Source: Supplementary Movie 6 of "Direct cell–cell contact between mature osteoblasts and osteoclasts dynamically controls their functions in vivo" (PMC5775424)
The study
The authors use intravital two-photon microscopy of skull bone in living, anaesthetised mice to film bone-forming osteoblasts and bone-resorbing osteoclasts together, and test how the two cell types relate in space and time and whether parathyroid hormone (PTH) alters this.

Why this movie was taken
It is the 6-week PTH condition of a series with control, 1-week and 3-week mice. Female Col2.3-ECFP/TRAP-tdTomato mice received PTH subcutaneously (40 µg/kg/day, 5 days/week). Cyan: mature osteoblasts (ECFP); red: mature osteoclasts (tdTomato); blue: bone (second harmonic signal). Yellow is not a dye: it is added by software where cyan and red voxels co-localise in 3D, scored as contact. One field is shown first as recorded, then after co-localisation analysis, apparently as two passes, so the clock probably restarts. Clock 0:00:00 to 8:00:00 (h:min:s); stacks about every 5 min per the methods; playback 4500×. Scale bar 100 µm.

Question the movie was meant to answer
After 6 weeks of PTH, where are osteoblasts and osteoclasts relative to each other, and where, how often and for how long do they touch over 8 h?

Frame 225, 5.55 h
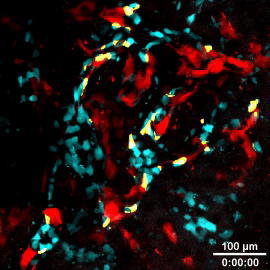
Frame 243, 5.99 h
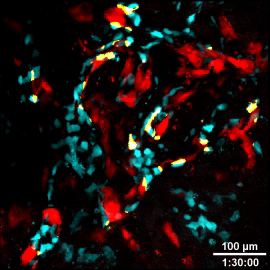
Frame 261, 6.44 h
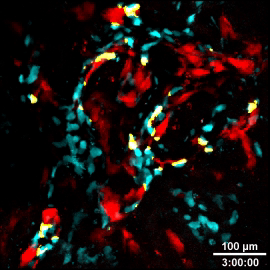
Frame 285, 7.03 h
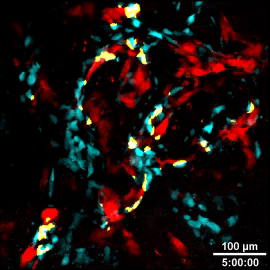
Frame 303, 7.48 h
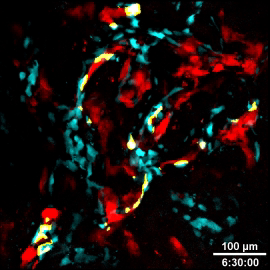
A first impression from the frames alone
Two osteoblasts go from patchy contact to nearly whole-body double signal that lasts. Seen: the uppermost osteoblast is only partly marked at 0:00 but almost entirely co-localised from about 3:30 to 8:00. The one at the slender osteoclast's end has a small mark at 0:00, a broad one by 2:00-3:00, and remains largely double-positive at 8:00. A boundary between two cells should remain an edge. Inference: the osteoclast progressively covers the osteoblast, the osteoblast takes up osteoclast material (vesicles or cytoplasm), or the osteoclast is engulfing it. Unlike the osteoblast at the topmost cluster, these do not return to single signal within the recording.

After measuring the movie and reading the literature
Two bone-building cells come to overlap osteoclast parts
Two bone-forming cells in a living mouse skull go from partly to mostly overlapping a bone-resorbing cell's red signal, but at both places the red was there before the cell's cyan signal moved onto it, so in this flattened movie the cells appear to slide over one another, with no positive sign that one took in the other's contents.

In a skull-bone movie from a mouse given PTH for six weeks, the first reader noticed two osteoblasts that begin partly marked as touching an osteoclast and end almost fully marked. The rise is there in 2 of 2 cells. The marked fraction at the uppermost one jumps from about 0.5 to 0.8 between 2.5 and 3.5 h, and the red-positive share of the other goes from 0.12 to 0.93, with a dip. 'Whole-body' is overstated: stronger red covers about 0.6 and at most 0.3 of the outlines, and the yellow mask spreads beyond the cyan.

Two limits come first. Depth cannot be tested, because the movie is a projection. And such rises are no commoner than chance: 2 of 42 long-tracked cells here, against 0-2 of 42 when the red image is displaced.

What can be tested is which colour reaches a place first. At the uppermost cell a red tip without cyan appears beyond the osteoblast's far edge at about 2.6-2.9 h, and cyan enters that spot only at 4.4-5.7 h. At the second cell the red spot is present from the start and cyan arrives at 4-5 h. The cyan then proves to be what moves: 6 pixels at the second cell, about 11 um, while the red profile shifts 0-1 pixel; 2-3 pixels at the first while the red tip does not shift. Red does not build up at the second cell; its local sum falls by about a quarter. Isolated osteoblasts show no common red rise, and drift is negligible. Neither cell loses cyan or shrinks. So the filling-in looks like cells moving over one another rather than uptake or engulfment; the covering part of the first reader's inference survives, at least in projection.

One measurement goes the other way. Inside the uppermost osteoblast red keeps rising to 8 h. It spreads from the side of the osteoclast's arm, which suits a widening arm, but uptake there is not excluded.

No clear repeat was found in 0-, 1- or 3-week movies, so nothing can be said about PTH. The paper already plots contacts lasting the full eight hours and describes projections that move while keeping contact. A later study from the same laboratory says this imaging could not resolve structures smaller than cells. What remains new is a small caution: in two cells, a filled yellow outline arose by relative movement, so it should not be read as internalised material.

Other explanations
1. Osteoblast takes up osteoclast vesicles or cytoplasm (about 6%). For: late in-fill at TOP, 1 of 2 sites. Against: red lies outside the cell first at 2 of 2 sites, and local red falls at END.
2. Osteoclast engulfs the osteoblast (about 5%). For: a process passes the TOP cell and overlap lasts to the end. Against: no ECFP loss or shrinkage (mean G 185 to 191 and 161 to 168; outline 88 to 118 and 40 to 40 px). No viability marker, and the cells were followed only 8 h.
3. Depth overlap without contact, or mask and axial blur (about 20% as a contributor; overlaps with the best explanation). Contact is scored on Sobel-enhanced, segmented surfaces, and the mask exceeds the cyan outline. The chance control fits this. Not separable here.
4. Bleed-through, unmixing or gain change (about 2%). Isolated osteoblasts do not show a common rise, though one group went 6.6 to 11.8 as its cyan area shrank.
5. Osteoblast switching on the TRAP reporter (about 2%). Does not explain red outside the cell beforehand.

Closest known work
Nearest: PMC5775424, the source paper (opened). Same movie; contacts up to 8 h and motile projections that keep contact. Left as new: for 2 cells, the order in which red and cyan reach a place and which of them moves; small and descriptive.
PMC8873258 (opened, passages): same laboratory and mice; osteoblast vesicles captured by osteoblasts, and TRAP-positive cells overlapping osteoblasts surrounded by them. States that earlier imaging could not resolve structures smaller than cells. Differs: cyan vesicles, not red entering osteoblasts.
PMC4148331 (opened, passages): cites cell-culture uptake of osteoclast TRAP by osteoblast-like cells, but its rat data argue against it. Differs: fixed tissue.
PMC7604953 (opened, passages): review restating the contact finding.
PMC7181839 (abstract opening only): zebrafish osteoclast-lineage cells take up osteoblast vesicles, the opposite direction.
PMC7938889 (abstract opening only): osteoclast fission, a different process.
Six searches found no paper on osteoclasts covering live osteoblasts in vivo; the search covers open titles and abstracts only.

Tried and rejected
Drift, recording cuts, bleed-through and gain change do not explain the rise. The four-movie scan with displaced-red controls gave no excess over chance. Automatic tracking swapped the lower neighbour of the END cell late, and the automatic cyan peak jumps to another cell from 7 h, so fixed ROIs, kymographs and profile shifts were used. The yellow ratio in the END box falls from 0.59 to about 0.4 after 2 h because neighbours share the box; it goes against the simple claim and was not relied on. My earlier statement that the late TOP rise had no front was wrong: row profiles show a gradient. Movie colour is coarsely sampled, so red is reliable to about 2 px.

